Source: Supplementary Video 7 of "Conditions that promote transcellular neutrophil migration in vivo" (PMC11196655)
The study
The authors use 3D confocal intravital microscopy in living, anaesthetised mice to compare how neutrophils leave venules of the omentum and the cremaster muscle, through the junctions between endothelial cells or through the endothelial cell body. They compare normal mice with mice whose VE-cadherin is replaced by a VE-cadherin-α-catenin fusion.

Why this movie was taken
It is a close-up of one neutrophil transmigration event in a short vessel segment, 3 h after IL-1β stimulation. Red is PECAM-1 (CD31), labelled by injected antibody to show endothelial cell junctions. Neutrophils carry EGFP (LysM-EGFP), but the green channel is omitted here, so they are not visible; the companion movie shows both channels. An arrowhead may mark the event. Single panel; tissue and genotype are not stated for this clip. Z-stacks were taken about 24 s apart; the printed clock runs from 5:23 to 8:41 (min:s). The printed scale bar is 15 µm (the legend says 20 µm).

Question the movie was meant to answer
Does the PECAM-1 pattern, at the junctions or in the areas between them, change while a neutrophil crosses the vessel wall, and if so where and when?

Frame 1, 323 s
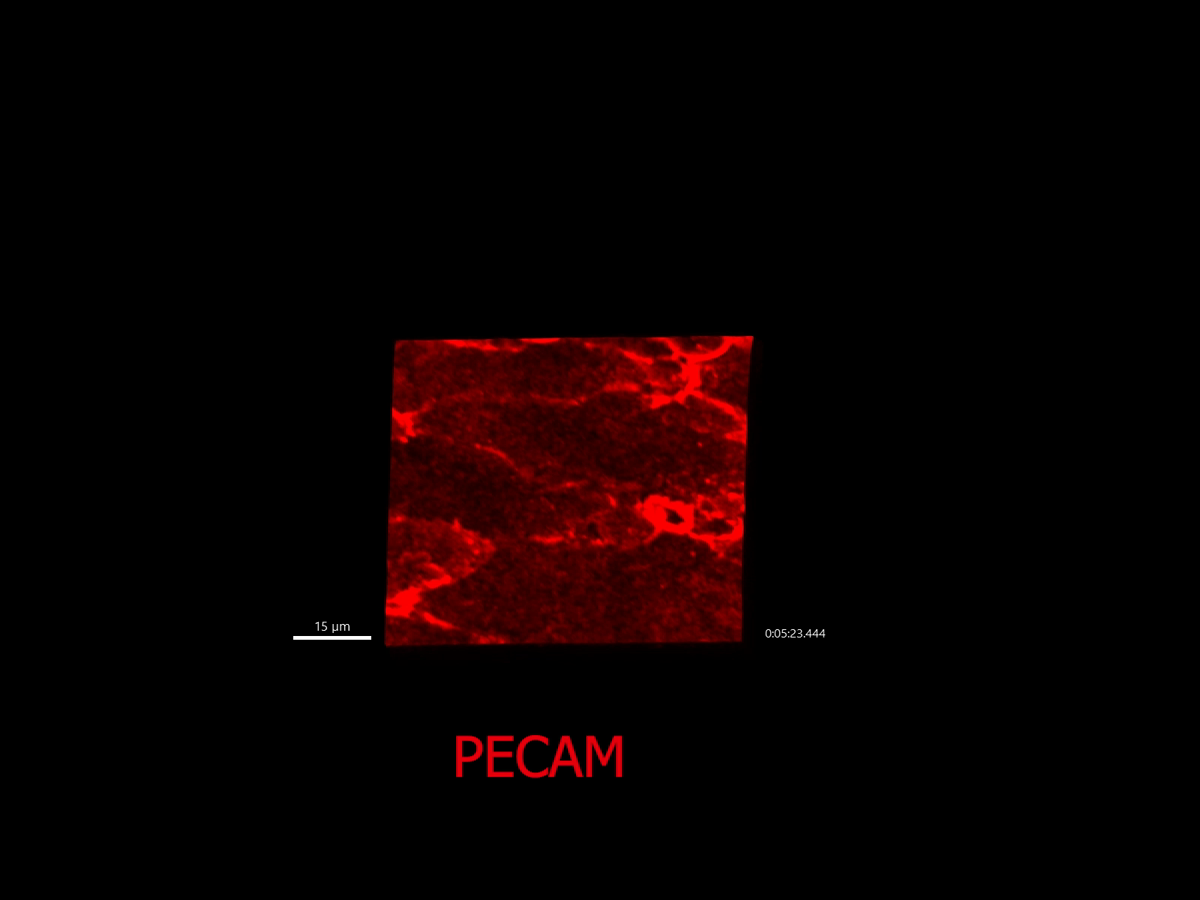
The wall of this inflamed venule is a single layer of elongated endothelial cells, joined edge to edge by junctions where PECAM-1 and VE-cadherin hold neighbours together. After IL-1β, endothelium in general displays selectins, ICAM-1 and chemokines that arrest neutrophils and guide them to exit sites. A neutrophil can then part a junction, with VE-cadherin giving way locally while PECAM-1 on both cells engages it, or push through the endothelial cell body, leaving the nearby junction closed. The VE-cadherin-α-catenin fusion strengthens the link to actin and stabilises junctions (PMC8729784), so it tests how far exit depends on junction opening; this clip's genotype is not given.

Here the PECAM-1 antibody outlines long, narrow cells, with dense label where several borders meet and weak, broken label along some borders between them. The faint signal across the cell bodies fits a non-junctional surface pool, though background may contribute. One border already carries a thick PECAM-1 ring around an unlabelled centre of about 3.4 by 2.2 µm, with a second loop beside it. In the companion view of this stack, which shows the EGFP-labelled neutrophils, the ring's centre has almost no EGFP while the loop beside it holds a neutrophil. The ring is therefore more likely a standing structure where junctions meet than a pore held open by a cell. A smaller dark spot, about 2 µm, lies beside a patchy border farther along.

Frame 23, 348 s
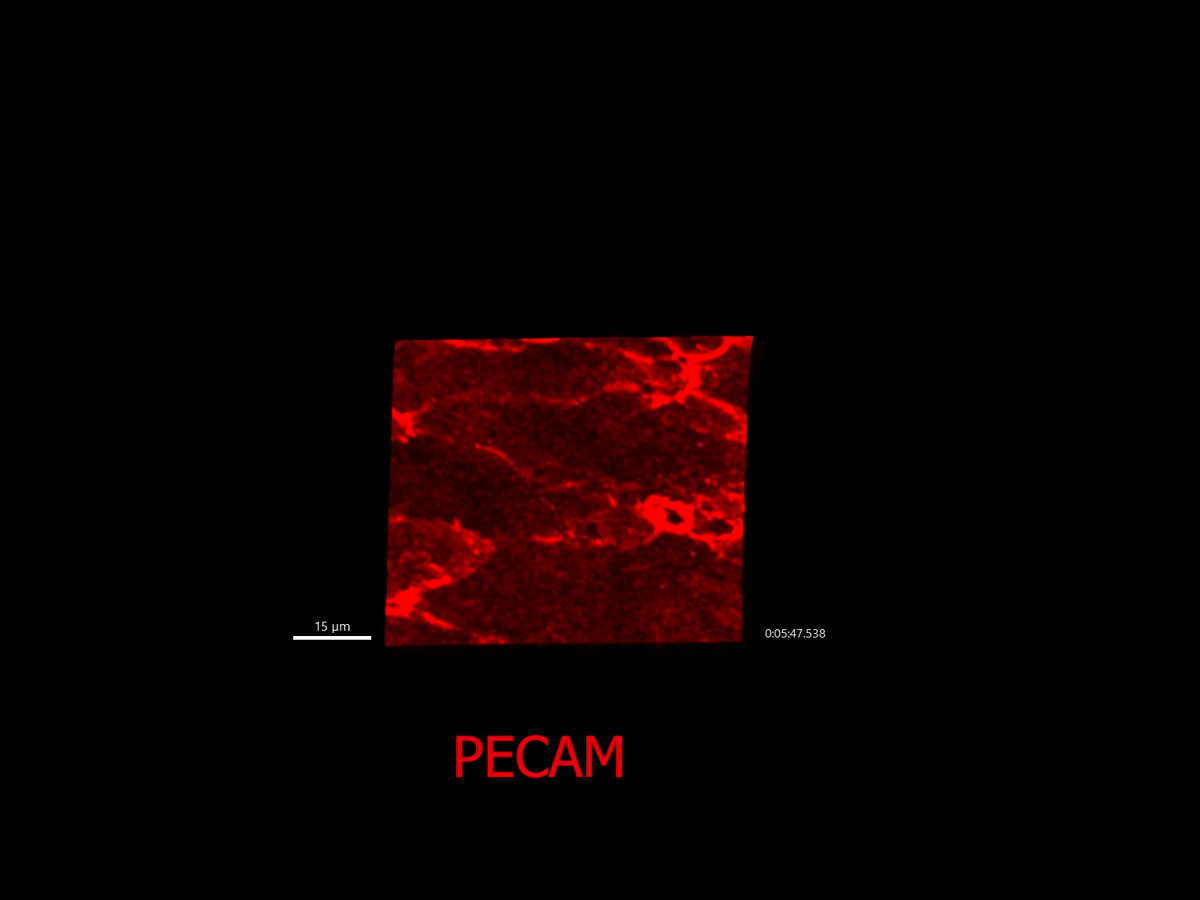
The venule wall offers no new sample over these 24 s. The thick PECAM-1 ring, its unlabelled centre, the neighbouring loop and the small dark spot by the patchy border are identical, and so is every detail of the faint signal over the cell bodies. A fresh z-stack of living tissue could resemble the last one but would not repeat it exactly, so this is the first stack still on display under a later clock time. It is not independent evidence that the junctions are stable.

The ring can still be tested by time. In cultured endothelium a neutrophil takes about 2 min on average to cross, with the pore widest near 1 min (PMC4737874), so a pore around a cell should soon widen or close. A standing junctional structure should instead keep its shape whether or not neutrophils lie nearby.

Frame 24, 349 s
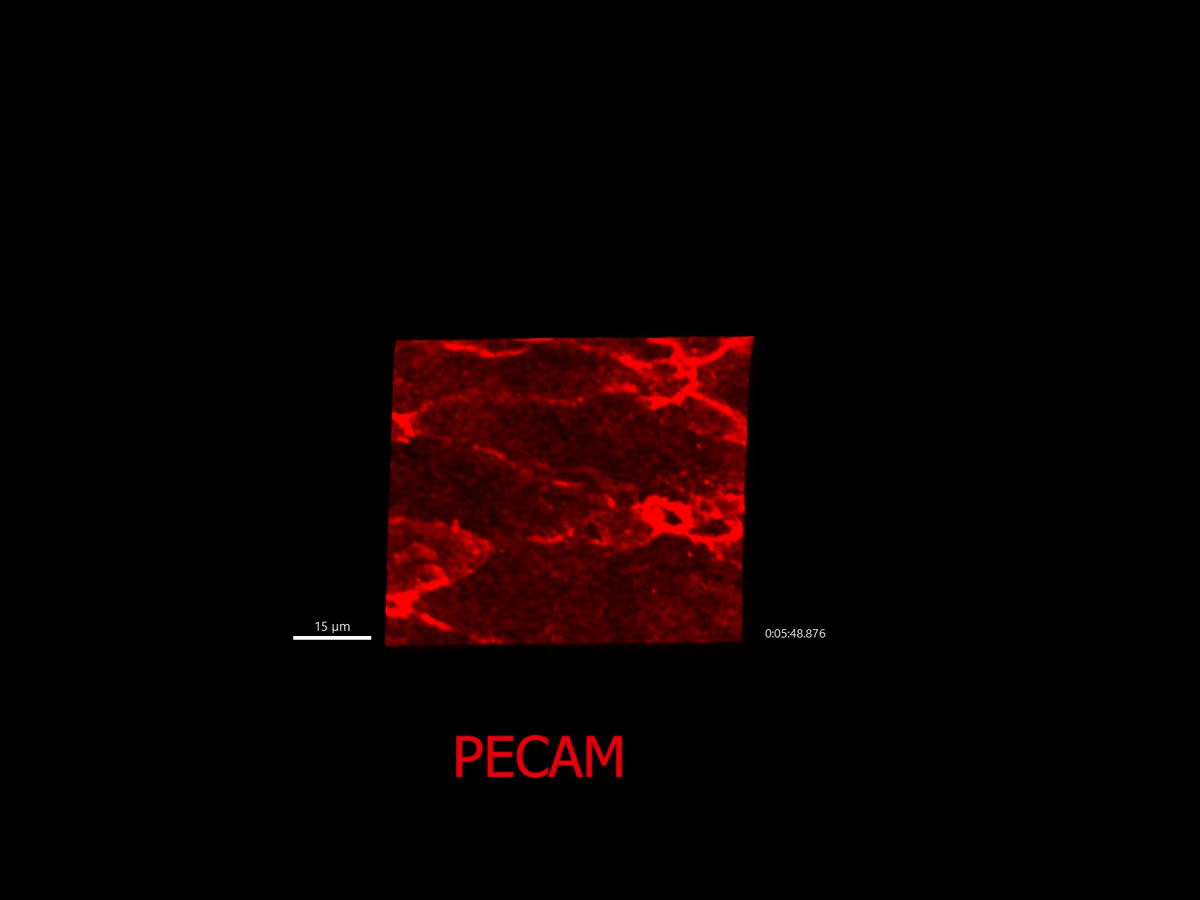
The junctions are largely holding their arrangement, while one endothelial cell body may be showing the first trace of an opening. This is a fresh stack, about 25 s after the first. Much of the fine texture over the cell bodies persists from that stack, as a slowly changing surface pool of PECAM-1 would, rather than random noise.

Within one elongated cell, several micrometres from its borders, a PECAM-1-poor spot of about 1 µm has appeared. It is the deepest dark point in the cell bodies of this stack, though still close to their normal variation. The companion view of the same stack shows a neutrophil lying over it. That could be an early probing site, but one faint point is weak evidence.

The thick PECAM-1 ring keeps its position and nearly its size, although a neutrophil now overlaps it in the companion view, and the loop beside it persists. The small dark spot by the patchy border reaches slightly toward the border, a change close to stack-to-stack variation.

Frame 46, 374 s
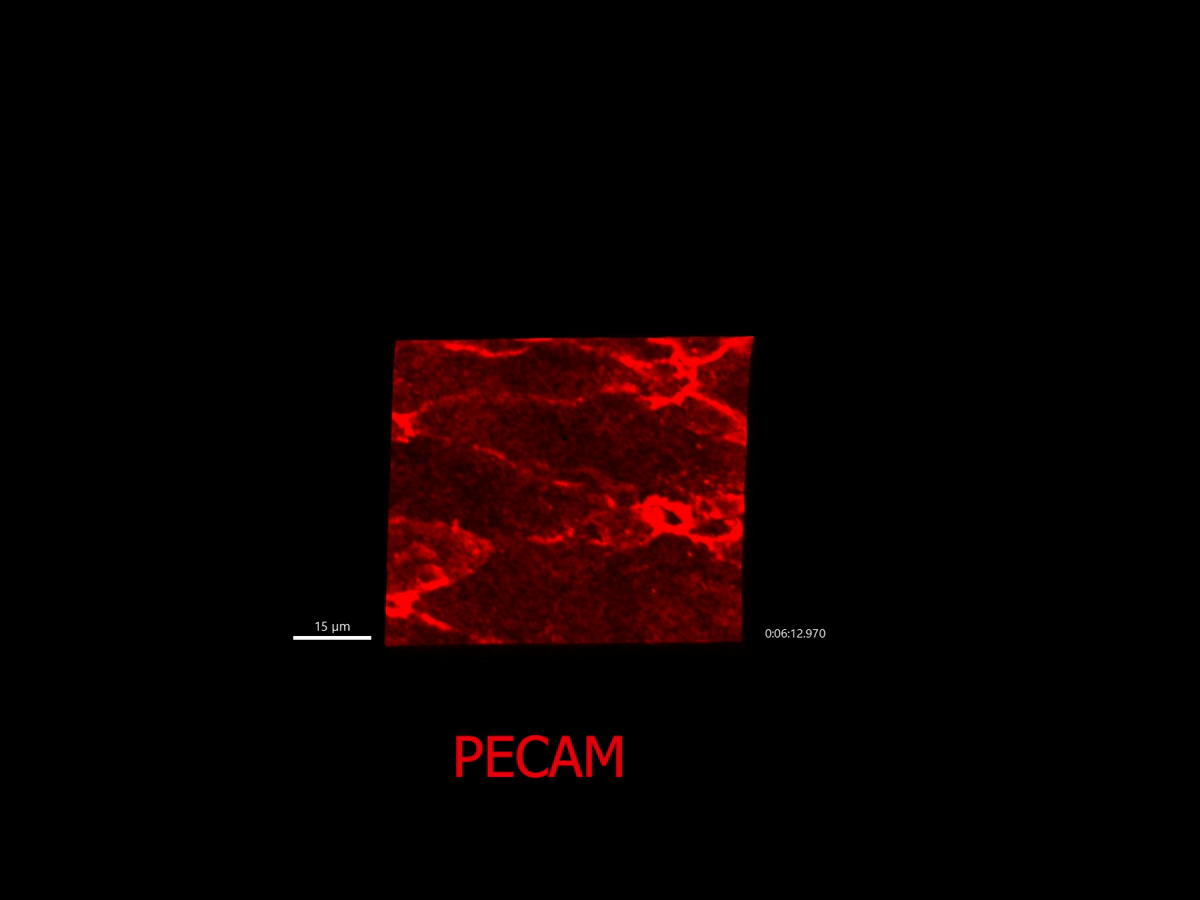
The venule wall gives no new information over this interval. The PECAM-1 ring, the loop beside it, the small dark spot by the patchy border and the faint 1 µm spot in the neighbouring cell body are all unchanged, and every detail of the texture over the cell bodies is repeated. A new stack keeps much of that texture but never all of it, so this is the 349 s stack held until the next acquisition about 25 s later.

Neither possible early pore has therefore been supported or weakened. Their failure to grow here cannot be read as a stalled neutrophil or an endothelium resisting opening, and the steadiness of the ring is not evidence that it is a permanent fold. The next fresh stack is the real test: a passage site should widen, close or push PECAM-1 aside, while a standing junctional structure should keep its shape.

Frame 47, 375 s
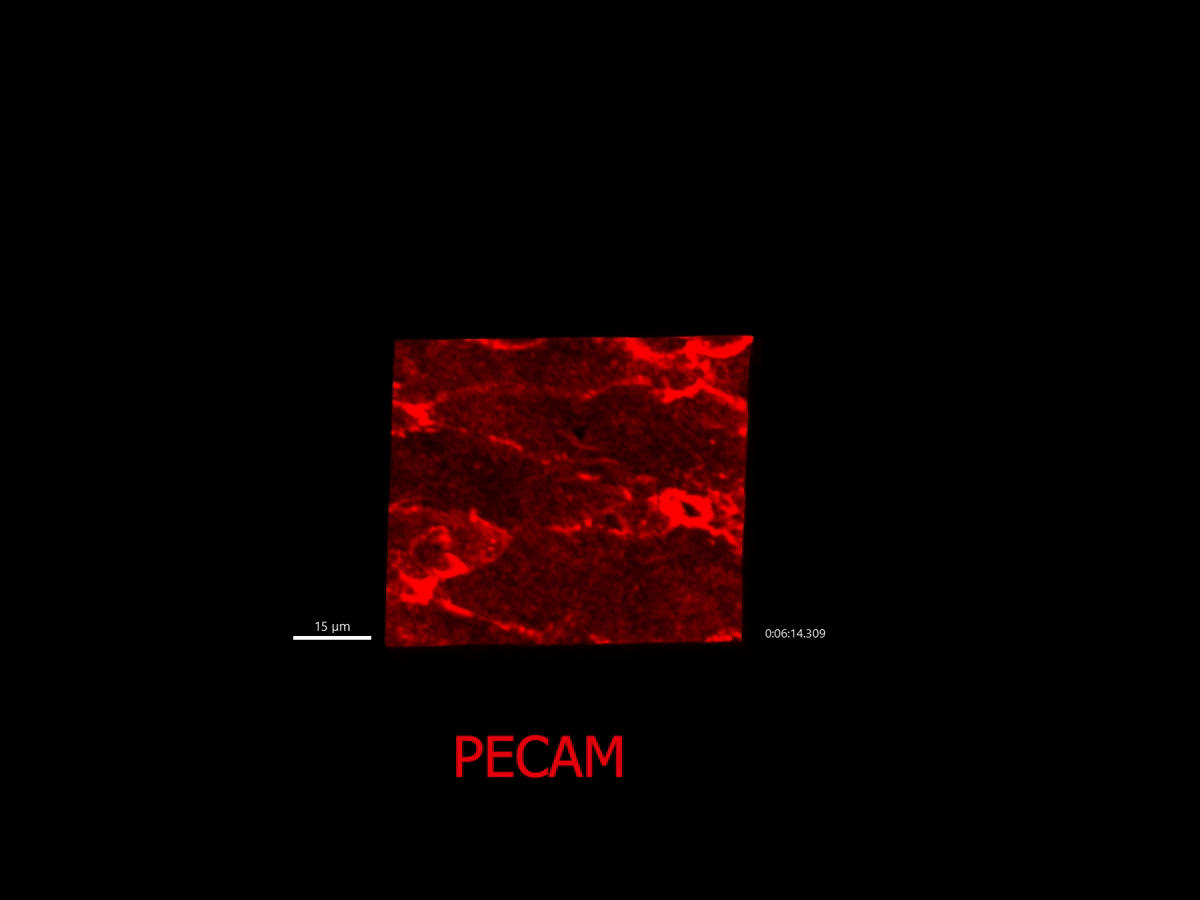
The endothelium is now opening a gap in a cell body rather than at a junction. A sharp, roughly triangular PECAM-1-free spot, about 2 µm across, lies within one elongated cell, several micrometres from its strongly labelled borders. A curved line of PECAM-1 runs along one edge, brighter than the same place was before. Once the whole-wall shift is allowed for, this is where the faint 1 µm spot lay about 25 s earlier, so that spot was probably its beginning.

In the companion view a neutrophil covers the spot. A transcellular pore held open by a neutrophil would displace the cell-surface PECAM-1 in this way while nearby junctions stay closed, but a brief indentation remains possible until the gap persists or grows.

The wall has shifted together by nearly 4 µm, probably by tissue movement, carrying the loop beside the thick ring partly out of view. The ring and the dark spot by the patchy border are nearly unchanged, and the ring's centre again has almost no EGFP, so it does not need a neutrophil to stay open. A curved PECAM-1 band in another cell looks more ring-like, though a focus change could explain it.

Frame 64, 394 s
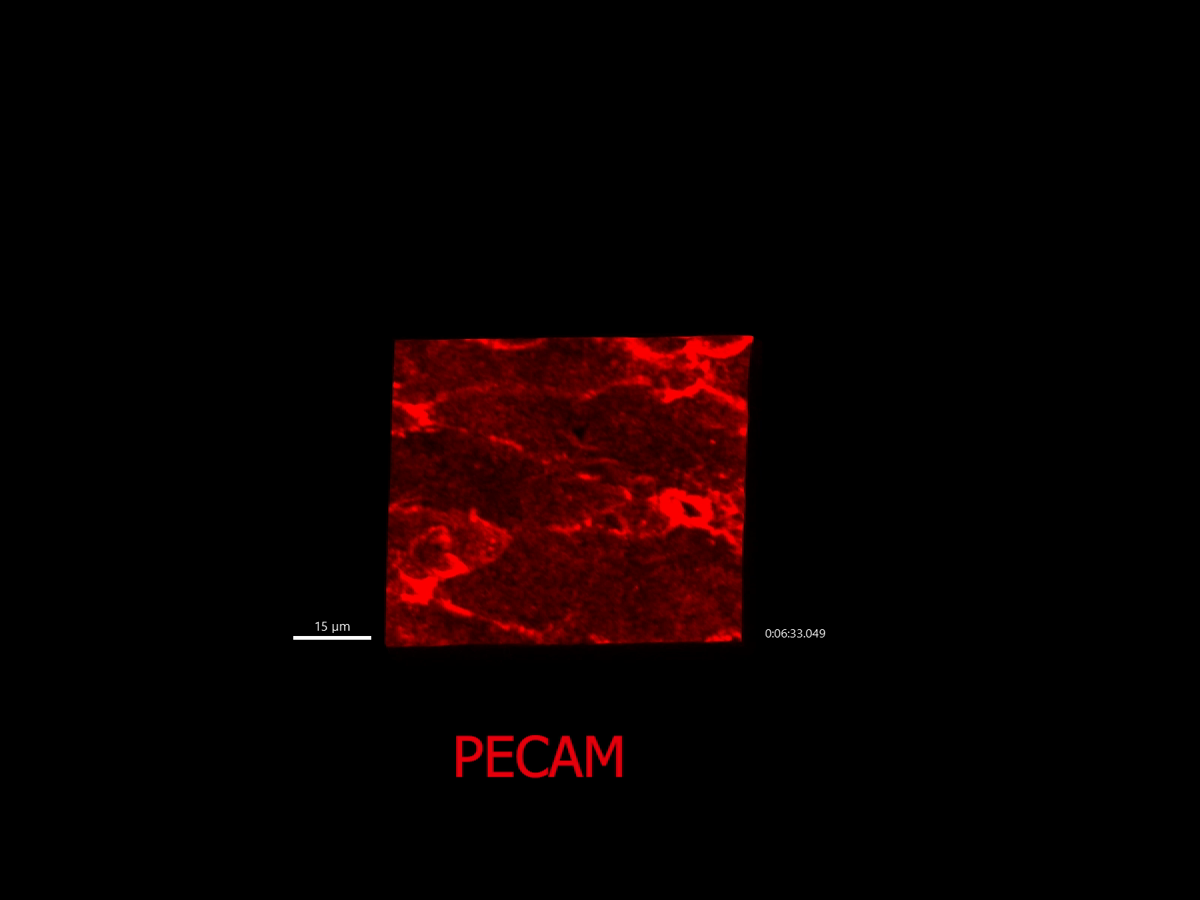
The endothelium shows no new behaviour over these 19 s. The triangular PECAM-1-free spot in the cell body, the curved line along its edge, the thick junctional ring and the grain over the cell bodies all match the 375 s view, so this is that same stack still on display.

The spot's apparent persistence therefore does not yet support a transcellular pore, because its clear form has been sampled only once. If a neutrophil is pushing through there, the next fresh stack should show the gap widening as the cell body follows its leading edge, while the nearby borders stay continuous. In cultured endothelium neutrophil pores reach about 4 µm in width, are rounder when they pass through a cell body, and close within a crossing time of about 2 min (PMC4737874). A spot that vanishes at once, or shifts with focus, would instead point to a shallow fold or a brief indentation of the endothelial surface.

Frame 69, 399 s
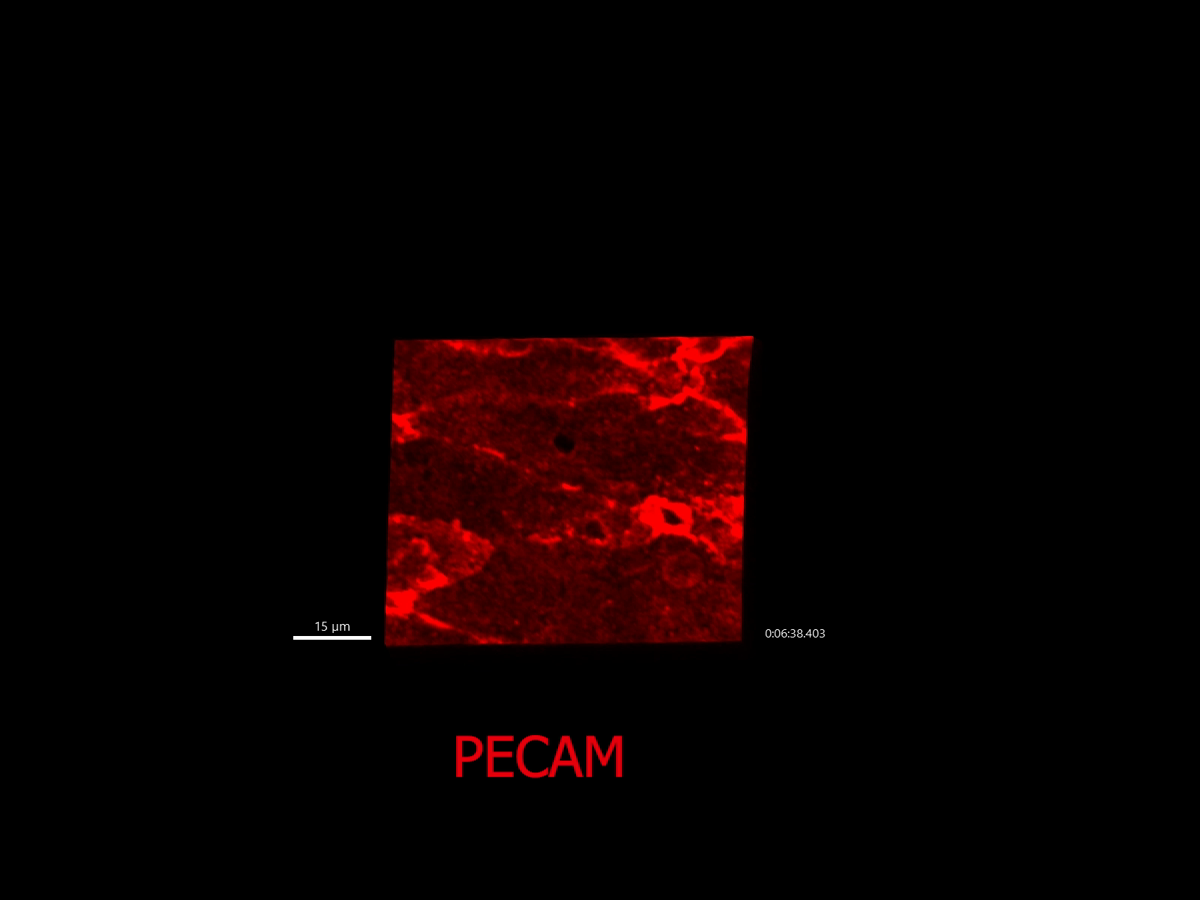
The endothelium is now being crossed through the body of one cell. Once the whole-wall shift is allowed for, the gap lies where the triangular spot was, but has become round and widened from about 2 to nearly 4 µm in this fresh stack, about 24 s later. In the companion view a rounded neutrophil 6–7 µm wide sits over it, and its EGFP fills the gap. The labelled borders several micrometres away show no matching gap. No continuous PECAM-1 rim surrounds the opening, but one flank is clearly brighter, in about the place of the earlier curved line, so PECAM-1 may gather on that side.

The dark spot by the patchy border has also become rounder and larger, about 2.5–3 µm, with partial PECAM-1 around it.

A PECAM-1 circle about 8 µm wide has appeared over another cell body, with raised label inside it too. In the companion view it has virtually no EGFP although EGFP surrounds it, so it is not an EGFP-bright neutrophil. A different PECAM-1-bearing blood cell is one guess. The thick junctional ring is nearly unchanged.

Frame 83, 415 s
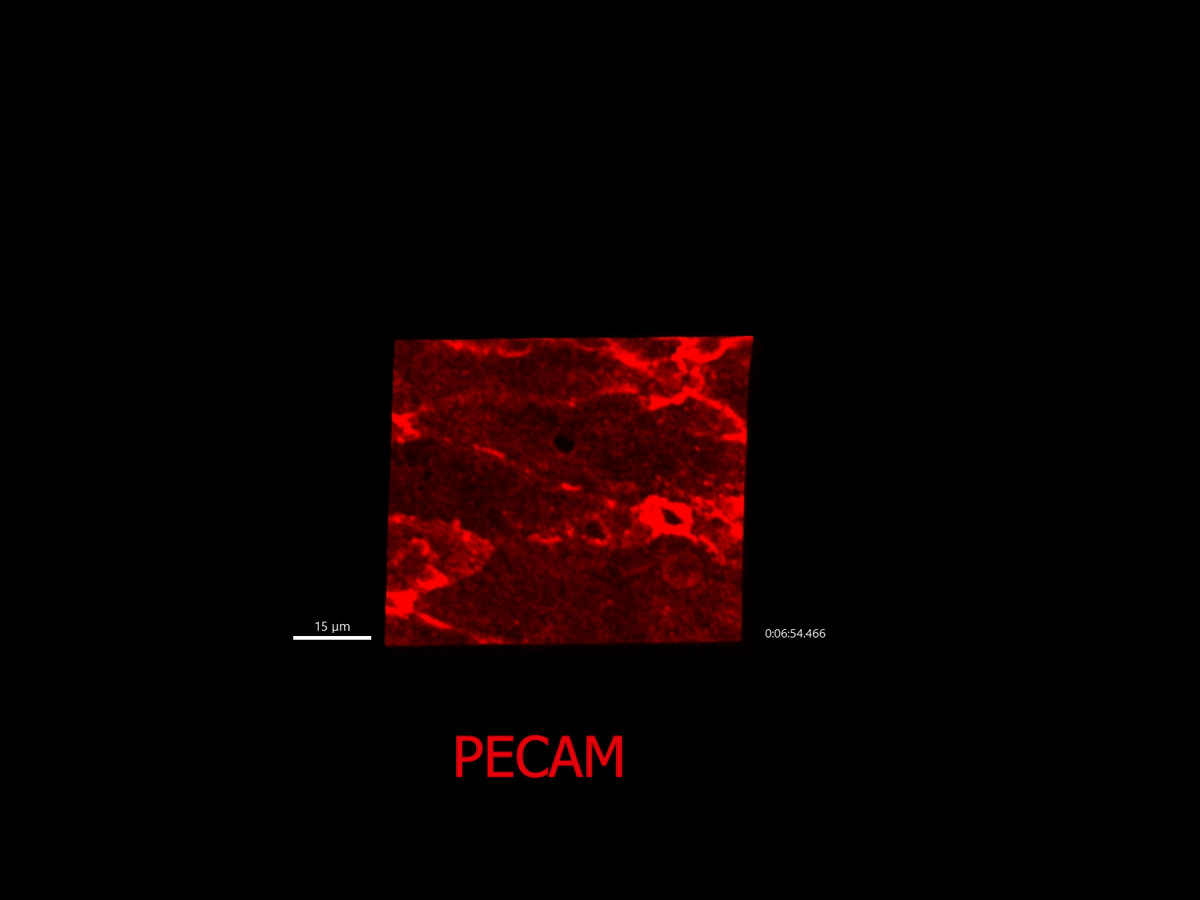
The venule wall offers no new sample over these 16 s. The round PECAM-1-free gap in the cell body, the dark spot by the patchy border, the faint circle and the thick junctional ring all match the 399 s view, as does the grain over the cell bodies, so this is almost certainly that stack held on display.

The gap's steady width therefore does not show that the pore has reached its full size or that a neutrophil has paused in it. The widening rests on two separate stacks, and the rounded, enlarged spot by the border and the faint circle each rest on one. If a neutrophil is crossing through the cell body, the next fresh stack should show the gap still open in the same place, or shrinking as the endothelial membrane reseals behind it, with the nearby borders unbroken. A circle that moves independently of the wall would favour a cell lying on the endothelium.

